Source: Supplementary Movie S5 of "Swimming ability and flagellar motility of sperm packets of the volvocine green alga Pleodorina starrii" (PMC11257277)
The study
The authors film and measure swimming and flagellar movement in three flagellated forms of a male strain of this green alga: asexual colonies, sperm packets (bundles of biflagellated male gametes) and single sperm released from packets.

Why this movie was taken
Flagella are hard to analyse in freely swimming packets, so a sperm packet was held by suction on a glass micropipette (tip about 20 µm) in a droplet of medium under mineral oil. The unisex male strain P7 was used, with sexual induction in nitrogen-free medium. Phase contrast, 40× objective, light above 620 nm, contrast enhanced; there is no fluorescent marker. It is a single greyscale panel: the packet body is the large rounded object at the top, cut off by the frame edge, and the flagella are the thin lines around it. Recorded at 1,000 frames per second; the caption gives playback as 1/50 of real speed, so frames are probably 1 ms apart (about 0.1 s in all). No clock is printed. Scale bar 10 µm.

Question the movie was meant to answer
How do the flagella of a held sperm packet move, what shape does each take through a beat, and how does the movement of neighbouring flagella relate in time and direction?

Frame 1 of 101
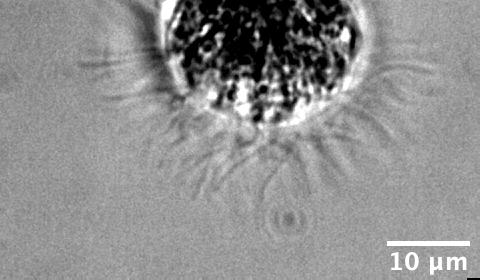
A sperm packet of *Pleodorina starrii* is a bundle of male gametes, made by repeated division of one parent cell, that swims as a unit toward female colonies before breaking into single sperm. Each sperm carries two flagella. In green algae generally, dynein motors slide the microtubule doublets of the 9+2 axoneme, and restraint of that sliding turns it into travelling bends. Because many cells share one body, propulsion depends on how their strokes combine. Suction stops the packet from swimming, so any flagellar displacement can be read as beating, and the light above 620 nm probably avoids triggering photoresponses.

The packet is intact: the packed sperm form one dense, granular mass about 24 µm wide, with no single sperm free in view. Many flagella fan out from its exposed surface, reaching roughly 7–10 µm beyond the cell bodies. They are caught in different shapes, some nearly straight along the flanks and others curved near the free end, where several neighbours bend alike. That suggests they are active, at similar phases locally, but one instant cannot separate beating from resting curvature or show stroke direction. Overlap and defocus also prevent pairing flagella to individual sperm. The coming milliseconds should show whether neighbours move together, in sequence or independently.

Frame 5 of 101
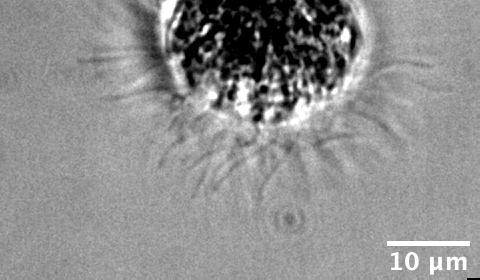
The flagella are beating: within about 4 ms they change shape and position while the packet body stays fixed, so axonemal dynein is probably driving sliding in flagella of many sperm at once. This answers the earlier doubt about resting curvature.

On both flanks, the most visible outer flagella shift slightly away from the free pole, toward the held side, with tips moving only about half a micrometre. A curved neighbour closer to the pole swings outward gradually. Nearer the pole, another flagellum becomes a clear arch, its outer part running sideways, in steps over successive frames; a bend developing along it would explain this, though rotation into the focal plane could contribute. Several flagella at the pole barely move over the same interval.

Neighbours therefore share a broad direction but not one phase or speed. In *Chlamydomonas* a beat takes roughly 20 ms, so this is probably only part of a cycle, too little to distinguish effective from recovery stroke.

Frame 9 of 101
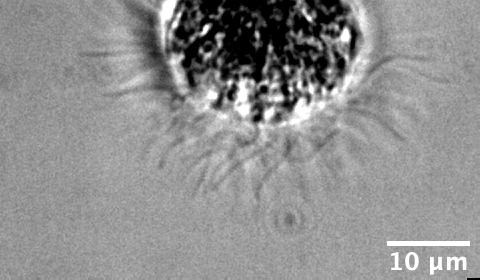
Dynein-driven bending is reshaping one flagellum near the free pole much faster than its neighbours. Over about 4 ms, the outer part of the arch that had run sideways straightens and tips back toward the packet surface, mostly by the midpoint of the interval. Its visible segment shortens, and a faint curve now continues from its lower end toward the pole. This flagellum has probably folded into a deep bend with its distal part pointing back at the cell bodies, as in a recovery stroke, although movement out of focus could also shorten it.

The flank flagella keep creeping toward the held side, by roughly 0.5–1 µm. On the flank nearer this flagellum, one becomes steeper near its base while its outer part stays nearly sideways, so the bend there is sharpening. Several polar flagella again hardly move. Neighbours therefore occupy different parts of the beat, but their ordering remains unclear.

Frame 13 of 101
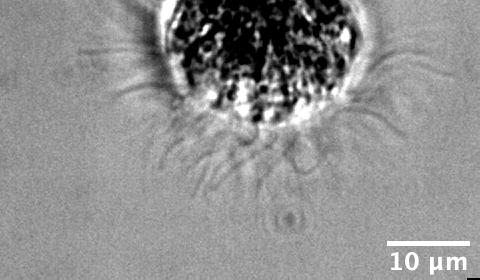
Near the free pole, the folded flagellum is passing a deep bend outward along its axoneme, which supports the recovery-like fold suggested earlier. The faint curve now resolves as a continuous U: its turning point advances about 1.5 µm away from the sperm bodies over roughly 4 ms, while the limb pointing back toward the packet shortens and fades and the U narrows. Shortening of the distal limb as the proximal side lengthens is expected if the zone of active dynein sliding travels toward the tip, though the tip could also be leaving focus.

On both flanks, flagella continue toward the held side by about 0.3–1 µm, but some also change shape. The lower one on the far flank goes from nearly straight to arched, because its proximal half moves that way while its outer end stays put, and the one beside the folding flagellum arches more strongly near its base. Both still travel in the same direction, so a base that leads while viscous drag holds back the outer part is enough to explain the arch; a basal bend before reversal cannot yet be told apart. Several polar flagella remain nearly still.

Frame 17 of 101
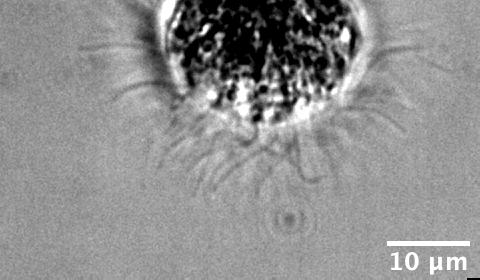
The folded flagellum near the free pole is unrolling its bend toward the tip, as expected late in a recovery stroke. Its turning point moves steadily another 1.1 µm or so from the sperm bodies over about 4 ms, and the U opens into a J, with a nearly straight proximal shaft and a short hooked end. Sliding has probably returned to near balance along the proximal axoneme while the bent zone nears the tip, although loss of focus could hide part of the distal limb. A faint shaft now running alongside is probably a neighbour.

Flank flagella are at other stages. On the nearer flank, two upper flagella lie close together: one loses its arch and straightens, while the outer part of the other, just below it, advances about 0.6 µm toward the held side. Nearer the pole, another keeps its basal bend while its tip advances about 0.7 µm. On the far flank, the lower flagellum arches further, because its middle still creeps toward the held side while its outer end drifts slightly toward the pole. That shift is only about 0.2 µm, too little to show a reversal. Most polar flagella change little.

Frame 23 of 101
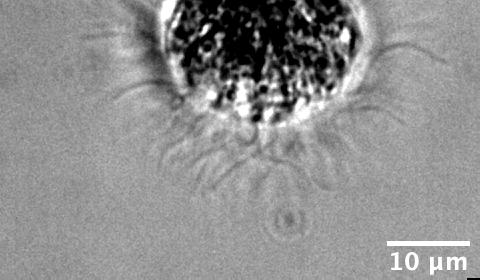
The polar flagellum is still unrolling its recovery bend. Over about 6 ms its hooked end travels steadily, some 1.5 µm toward the nearer flank and about 0.8 µm farther out, as the shaft leans the same way, straightens and fades. The hook opens but persists to the end of the interval, so bend propagation explains the movement better than the start of an effective stroke, although tilt out of focus could exaggerate it. On its polar side, a neighbour resolves as a smooth arch leading toward the hook. Their outer ends stay apart, so these are two flagella that happen to lie close together, perhaps recovering one after the other.

On the nearer flank, the two upper flagella merge into what looks like one long arch, its outer part about 1 µm closer to the held side. The far flank's upper flagellum moves the same way by about 1.2 µm, probably still in its effective stroke. The lower one stays arched and almost still, as if its stroke had stalled, but nothing yet shows it reversing.

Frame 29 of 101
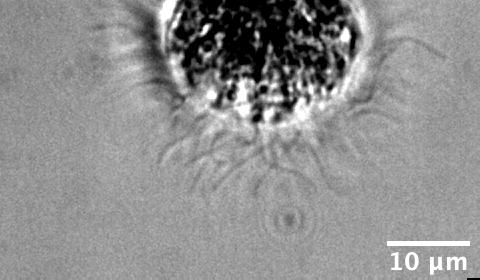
A flagellum on the nearer flank is probably starting its recovery stroke. In the last 2–3 ms a steep dark shaft becomes clear against the sperm bodies, kinked near its base and lying along the packet toward the held side. A new basal bend in an axoneme that has ended its effective stroke would produce this shape. The shaft runs into the base of the upper arch, but that arch's tip still moves about 0.6 µm toward the held side over 6 ms, so the kinked shaft is more likely a separate, overlapping flagellum. The arch below it stops advancing.

On the far flank, the lower flagellum's inner part holds its place while its outer part fades, so neither a continued stroke nor a reversal can be read. The upper one moves another 1.1 µm toward the held side. Such power strokes from free pole to held side would drive a free packet pole-first, and free packets filmed in the same study do swim with their flagella leading (Movie S1).

Near the pole, the recovering flagellum's slanted shaft sharpens and still carries a shallow curve at its tip, so its bend has nearly run out. Its arched neighbour straightens in the same way.

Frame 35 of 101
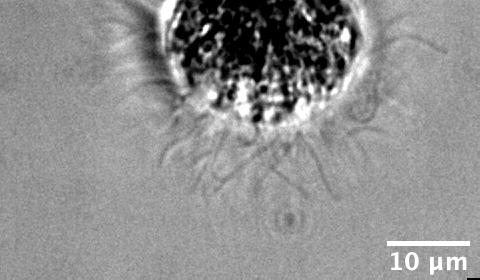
The kink on the nearer flank has developed into a deep recovery-stroke fold, so that flagellum has probably reversed. Over 6 ms its turning point moves steadily about 2 µm toward the free pole, and by the end a rounded U stands clear of the sperm bodies, much like the U near the pole in frame 13. Folding close to the body probably reduces backward thrust, because the flagellum pushes against less fluid. The upper arch stays almost in place as the folded shaft separates from it, so the two are different flagella.

The small arch just below shifts poleward by about 2 µm alongside the U, suggesting that close neighbours reverse nearly together. At the pole, the flagellum that folded first and its neighbour lose their distal curves and become almost straight, probably as bends run out at their tips before the next effective stroke. The flank folds roughly 24 ms after the polar flagellum, but one pair cannot establish a wave. The far flank changes little.

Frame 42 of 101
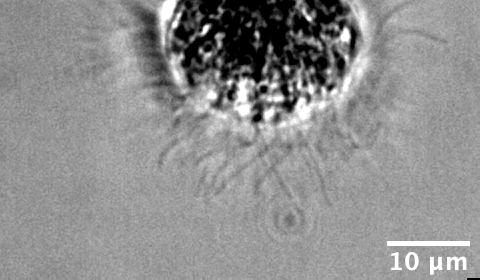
The flank flagellum that folded is carrying its bend toward the tip, completing the fold and then unrolling as the polar flagellum did around frames 13–17. Its turning point moves steadily about 3 µm farther from where it began, at roughly 0.4 µm per millisecond, while the limb pointing back toward the held side fades and the rounded U narrows into a pointed end. This fits sliding that switches off behind the travelling bend, although tilt out of focus could also hide the distal limb. The small arch beside it fades within about 3 ms, so whether those neighbours recover together remains untested.

The upper flagellum on this flank keeps its long arch and creeps about 1.4 µm toward the held side, confirming that it is a different flagellum from the folded one and is probably still in its effective stroke. The two straight polar shafts on this side turn by about 1–1.5 µm toward the far flank, probably finishing recovery. On the far flank, outer segments blur and cannot be staged.

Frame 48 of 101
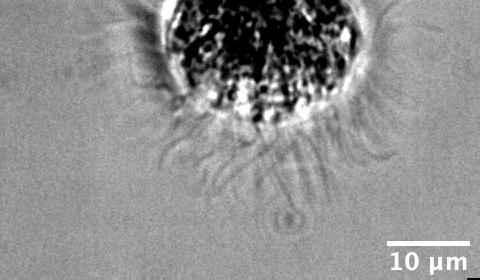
The flank flagellum is still in its recovery stroke, unrolling its fold as the bend travels toward the tip. Its turning point moves about another 2 µm from the sperm bodies over 6 ms, at much the same pace as before, while the U opens steadily into a broad hook. The distal limb first points back toward the held side and then lies nearly sideways, pointing away from the packet. That limb is still about 3 µm long, so its fading and the pointed end at frame 42 probably reflected focus or overlap rather than a bend nearly run out.

Just poleward, other curved shafts become clear beside it from about frame 45, roughly parallel by the end. This supports close neighbours recovering at similar phases, though direct coupling is not shown. Of the two straight polar flagella, the one nearer this flank stops drifting and in the last 3–4 ms turns back toward it by about 0.4 µm, perhaps the first sign of its next effective stroke. The other barely moves, and another shaft appears between them. The nearer flank's upper flagellum creeps toward the held side, but its outer part fades, leaving its reversal unresolved.

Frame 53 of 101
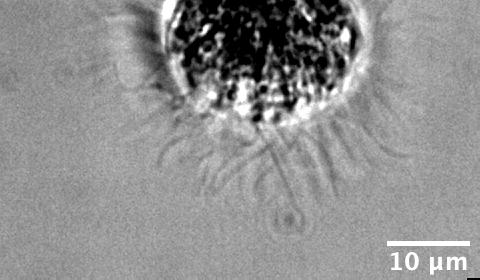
The flank flagellum is finishing its recovery stroke, with its bend nearly run out at the tip. Over about 5 ms the hook opens steadily into a shallow curve, and the tip extends roughly 2 µm outward, with the distal limb now pointing away from the packet. Inter-doublet sliding has probably returned near balance along most of the axoneme. From the first fold to this shape took about 24 ms. Just poleward, several shafts resolve as a nearly parallel fan, strengthening the case that close neighbours share a phase.

One straight polar shaft moves about 1 µm toward this flank, possibly starting its effective stroke, while the one nearer the pole stays almost still. On the far flank, a faint rounded bend moves roughly 1.5–2 µm outward from the sperm bodies, with a limb toward the held side. It is probably another recovery fold, at a pace similar to the earlier ones, though the packet's halo blurs it. If so, the two flanks are out of phase here.

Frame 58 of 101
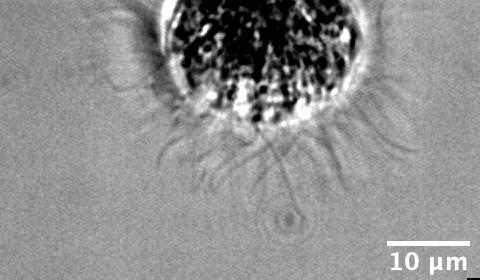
The flank flagellum is passing from recovery into its next effective stroke. Over 5 ms its shallow curve stays extended while the tip moves roughly 1 µm outward and toward the held side. The straight polar shaft that had begun to turn continues the same way, its tip steadily covering about another 1.3 µm as its base arches, so its effective stroke is now more likely. Dynein activity near the base is probably swinging these axonemes as extended levers, which push against more fluid than folded ones. The shaft closer to the pole hardly moves, suggesting a phase lag between neighbours.

On the far flank, the suspected recovery fold resolves as a rounded bend: a nearly sideways proximal shaft turns toward the held side, and the turning point travels about 1 µm farther out. This supports the flanks being out of phase locally. Farther toward the held side on the nearer flank, several outward-curving shafts become clearer, but their stroke phase is unresolved.

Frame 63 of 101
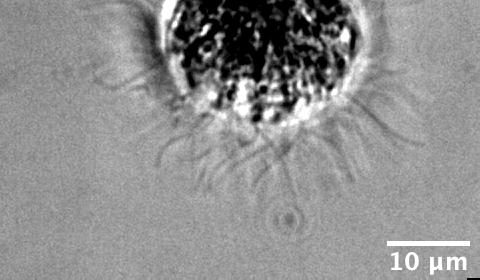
Two neighbouring flagella on the nearer flank are in their effective stroke. Over 5 ms the flagellum that had just recovered swings its tip steadily, about 1.4 µm outward and toward the held side, while its proximal shaft straightens and becomes traceable almost to the sperm bodies. Its poleward neighbour, the polar flagellum that had stood straight and then begun to turn, sweeps the same way by about 1.3 µm and keeps its proximal arch. Sliding concentrated near the base is probably turning both axonemes as long levers; their similar direction and pace strengthen the case for local phase sharing.

The shaft nearest the pole may be starting later: its mid-region shifts about 0.6 µm toward this flank while its tip stays almost still. That would fit a stroke that begins at the base, although an overlapping flagellum there could mimic the bowing.

On the far flank, the recovery bend travels another 1–1.5 µm outward and opens into a shallow hook, so the distal unrolling seen earlier recurs there, still out of phase with the nearer flank.

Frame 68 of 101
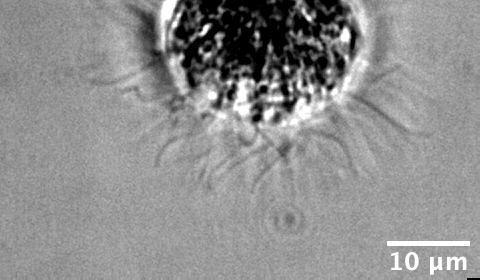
The flank flagellum on the nearer side and its poleward neighbour continue their effective strokes, but their shapes now differ. Over 5 ms the flank flagellum turns steadily as an almost straight lever, its tip moving about 1.2 µm toward the held side. The neighbour's tip moves less than 1 µm while its proximal arch rounds and swings outward, suggesting that its base leads and viscous drag holds back the outer part. Shared direction therefore still hides a probable phase lag. The shaft nearest the pole fades, so its suspected stroke start cannot be followed.

Farther toward the held side, another flagellum straightens and becomes clear from about 2 ms onward, angled toward the held side. It is probably late in its effective stroke, though entry into focus contributes.

On the far flank, the recovering flagellum loses its hook and lies almost straight, so its bend has nearly run out at the tip. A small kink becomes clear beside it toward the pole, and its turning point shifts about 1 µm outward over the last 4 ms, so it is probably a neighbour's recovery fold starting its way to the tip. The arched flagella between there and the pole barely move.

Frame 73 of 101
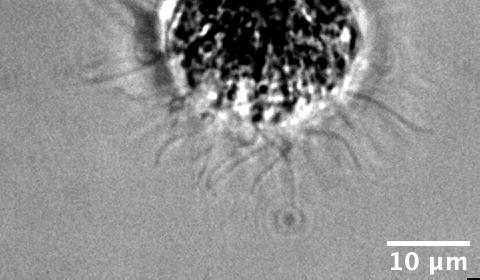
On the nearer flank, the flank flagellum is still in its effective stroke but no longer turns as a straight lever. Over 5 ms its proximal shaft rounds into an arch and its middle moves about 1 µm toward the held side, while the tip advances only about 0.5 µm. Its base now leads, as its poleward neighbour's did earlier, so viscous drag is probably bending both axonemes. The neighbour keeps its arch and continues outward by up to 1 µm, so the two are more alike again and any phase lag is small. Between them, a short proximal shaft becomes clear, perhaps another sperm's flagellum entering focus.

Farther toward the held side, the flagellum I staged as late in its effective stroke fades within about 3 ms. A small dark bend then appears close to the body, possibly a recovery fold, but the link is unproven.

On the far flank, the recovered flagellum straightens and becomes traceable to the packet, so its recovery is nearly complete. The kink beside it keeps travelling: its turning point moves about 1.9 µm outward in 5 ms, close to the pace of the earlier folds, while the limb beyond it shortens and fades. A close neighbour is therefore probably recovering just behind the first, in sequence rather than in step. Arched flagella nearer the pole barely move.

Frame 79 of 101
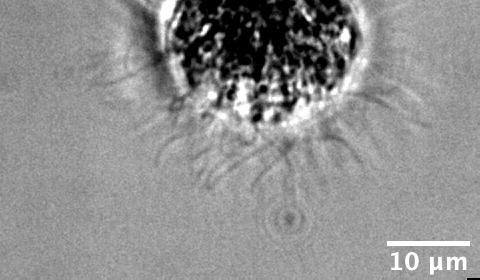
The two staged flagella on the nearer flank are probably nearing the end of their effective strokes. Over 6 ms the flank flagellum's outer shaft advances about 0.5 µm and fades, compared with more than 1 µm per 5 ms earlier. From about 4 ms a second limb diverges near its base, lying nearly sideways and lengthening to about 4 µm. The original shaft is still traceable below it, so this is more likely another flagellum coming into focus than a new bend.

The poleward neighbour slows too, its outer part advancing only about 0.5 µm. Its base changes from about 3 ms onward: the sideways proximal limb gives way to a steep, dark shaft with a kink. Renewed basal sliding could be starting a recovery fold, but the outer part has not turned back and an overlapping shaft would look the same, so reversal is unproven.

On the far flank, the recovered flagellum stays straight and drifts about 0.5 µm toward the pole. It is probably completing its recovery, with its effective stroke not yet begun. Arched flagella nearer the pole remain almost still.

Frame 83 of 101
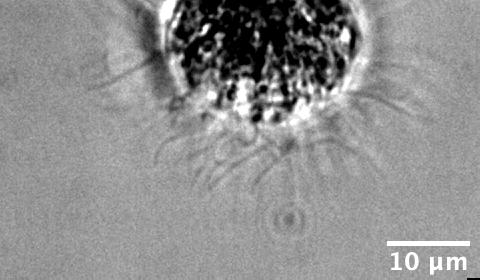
The poleward neighbour on the nearer flank is at the turn between its strokes. Within about 4 ms its outer part still shifts roughly 1 µm toward the held side, mostly in the last 2 ms, while the top of its arch moves about 0.4 µm away from the sperm bodies and its sideways proximal limb returns as part of one long, low arch. The base has stopped leading and the outer part is catching up, as expected if active sliding is switching sides near the base. The steep, kinked shaft separates from the arch and sends no fold outward, so it was probably an overlapping flagellum.

The flank flagellum still creeps about 0.5 µm toward the held side, at roughly half its earlier pace, and no recovery bend has formed. The sideways limb beside it briefly looks hooked, then fades without a traceable bend, so it cannot be staged.

On the far flank, the recovered flagellum sharpens beside the packet. Its proximal half moves about 0.5 µm toward the held side while its tip drifts slightly the other way, as if its effective stroke is starting from the base. The arched flagella nearer the pole again barely move, so activity remains uneven across the packet.

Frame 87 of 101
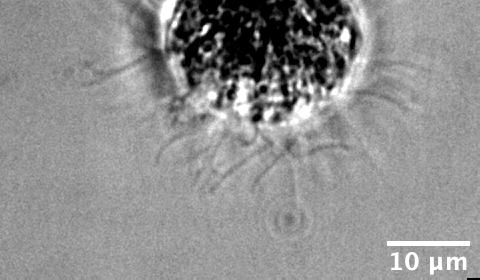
On the far flank, a flagellum is probably carrying a recovery bend toward its tip while its close neighbour begins an effective stroke. A small hook appears within about 1 ms beside the outer end of the straight shaft and shifts roughly 1–1.5 µm farther out by the end, a pace similar to the earlier travelling folds. As it does so, the outer shaft separates into two limbs, so two overlapping flagella are more likely than one forked shape; whether they belong to one sperm cannot be told. The shaft itself moves about 0.6 µm toward the held side along its length, supporting the effective stroke that seemed to be starting at its base.

On the nearer flank, the poleward neighbour is beginning to reverse. Its low arch flattens steadily into a limb rising away from the pole: the arch's top moves another 0.7 µm from the sperm bodies while its outer end shortens by about 1 µm. The polar flagellum passed through the same shape around frame 5, just before it folded. The flank flagellum creeps about another 0.5 µm toward the held side, and most polar shafts barely move.

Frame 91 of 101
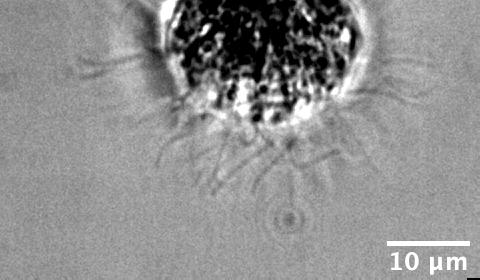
The poleward neighbour near the free pole is entering its recovery stroke, folding much as the polar flagellum did around frames 9–13. Within about 4 ms its smooth arch straightens into a slanted limb pointing back toward the packet. The limb's lower end moves about 1 µm away from the sperm bodies and curves into a shallow U, while its far end withdraws by about 1 µm. A bend travelling along the axoneme would do this, although an overlapping shaft could supply part of the U. Its base and its frame-to-frame course link it to the polar flagellum that folded at the start of the movie, stood straight around frames 35–44 and then swept toward this flank. If so, one flagellum is now starting its second recovery.

The flank flagellum's outer part flattens and shifts roughly 0.5 µm toward the held side, so it has probably not reversed, though a second limb beside its tip blurs its outline.

On the far flank, the two limbs now separate along much of their length, supporting two flagella. The hook opens slightly near its tip, and the lower shaft moves another 0.8 µm or so toward the held side, strengthening its effective-stroke reading. Most other polar flagella barely move.

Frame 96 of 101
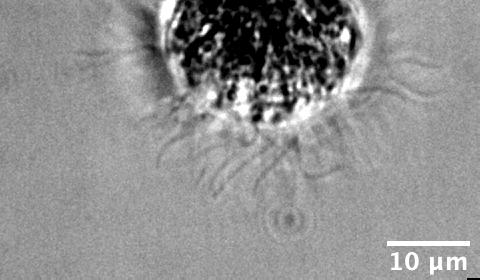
The flagellum folding near the free pole is passing its bend outward, so recovery is now the better reading. Over 5 ms its turning point moves steadily about 1.3 µm from the sperm bodies, and its distal limb shifts outward too, swinging from slanted to nearly sideways. In the last 2 ms a proximal shaft becomes traceable, leaving one continuous U and making an overlapping shaft less likely. The same shapes appeared near the pole roughly 80 ms earlier, so if the tracking is right this flagellum beats at about 12 Hz. That is slow beside *Chlamydomonas*, at about 60 Hz, but close to the four-celled relative *Tetrabaena*, at 16 Hz (PMC8547699), and to *Gonium*, at about 10–15 Hz (PMC7616084).

The flank flagellum creeps about another 0.5 µm toward the held side and has passed 60 ms without a second fold, which also fits a slow beat. Beside it, on its held side, a second flagellum becomes clear and reaches about 2 µm farther out; together they look like one shallow S. On the far flank, the paired limbs both move 1–1.5 µm toward the held side as the hook disappears, suggesting both are in effective strokes, before fading.

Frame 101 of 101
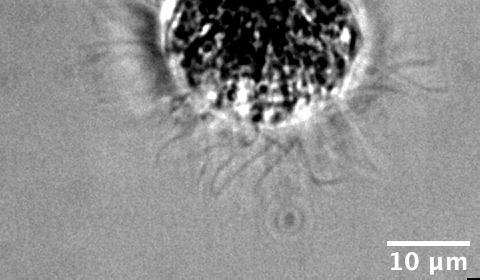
The polar flagellum is unrolling its recovery bend toward the tip, repeating the sequence seen around frames 13–17 about 84 ms later. Over 5 ms its turning point moves steadily about 1 µm outward and toward the nearer flank, and the U opens into a J with a nearly sideways distal limb and a traceable proximal shaft. Sliding is probably rebalancing behind the bend. One flagellum has thus probably shown a whole beat: fold, unrolling, a straight pause, an effective sweep and a second fold.

On the nearer flank, the second flagellum now clearly diverges from the flank flagellum and runs inward on its held side. The flank flagellum itself moves about 0.6 µm more toward the held side as its outer part fades. Its effective stroke has lasted more than 40 ms, and the movie ends before it reverses. The flagellum above loses its arch as its tip shifts slightly toward the held side, probably late in its effective stroke.

The far-flank pair also continues that way by about 0.6 µm, then fades; several polar neighbours barely move. Strokes thus share a pole-to-held-side direction, with similar phases only locally; no packet-wide wave is established.

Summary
A sperm packet swims with the flagella of many gametes on one body. Dynein-driven sliding probably powers each stroke: an extended sweep pushes fluid, then a fold carries the flagellum back with less drag. With the packet held, beating persists but is slow and uneven.

At 0–22 ms, flagella on both flanks sweep from the free pole toward the held side, while a polar flagellum folds (about 8 ms) and unrolls its bend until about 35 ms. It stands almost straight to about 44 ms, sweeps toward the nearer flank until about 80 ms, then folds again and reaches a J by 100 ms: probably one whole beat. A flank flagellum folds from 28 ms, unrolls until about 52 ms, then sweeps, slowing after 72 ms, without reversing by the end. On the opposite flank two close flagella recover in sequence, at about 50–67 and 62–73 ms. Many polar flagella barely move. The stroke direction fits free packets, which swim with their flagella leading (Movie S1). Overlap and focus leave several identities unsettled.

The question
The movie answers this partly. Shape is clearest: in recovery a flagellum makes a U, then a J, then a shallow curve as its bend moves outward (frames 9–30, 35–53 and 91–101). In the effective stroke it sweeps extended, later arching as its base leads (frames 45–80). Visible effective strokes on both flanks run from the free pole to the held side. Timing is less clear. One polar flagellum probably repeats its shapes after 80–84 ms, about 12 Hz, a single measured cycle. Some close neighbours move at similar phases (frames 53–63), others follow one another after about 10 ms (far flank, frames 50–73), and the flanks differ in phase. No packet-wide wave or sperm-by-sperm pairing can be established. In held *Volvox*, by contrast, a wave runs along the stroke direction at about 32 Hz (PMC4528573).

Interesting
1. Recovery bends travel at roughly 0.2–0.45 µm/ms, and unrolling takes about 24–30 ms. The beat of about 12 Hz is far slower than *Chlamydomonas* (about 60 Hz, PMC8547699) but near *Gonium* (10–15 Hz, PMC7616084). A released sperm (Movie S4) repeats its beat every 21 frames, about 48 Hz if it was filmed at the same rate. Crowding in the packet, or suction, may therefore slow each flagellum. Confidence is moderate for speed and period, low for cause. Longer recordings, with sperm held the same way, would test this.

2. Several arched flagella near the pole, toward the far flank, sway by less than about 0.7 µm from about 22 ms to the end, longer than a straight pause in the tracked beat. They could be quiescent or beating out of plane. Confidence is moderate that displacement is low, low for the cause. Multi-plane high-speed imaging or rotating the packet would distinguish these.

3. Two close far-flank flagella both move toward the held side (frames 91–101). If they belong to one sperm, its flagella beat in parallel, as in peripheral cells of *Gonium* (PMC7616084), unlike the opposed strokes of *Chlamydomonas*. Confidence is low, because pairing is unseen. Labelling basal bodies and flagella, or imaging thinly populated packets, could test this.

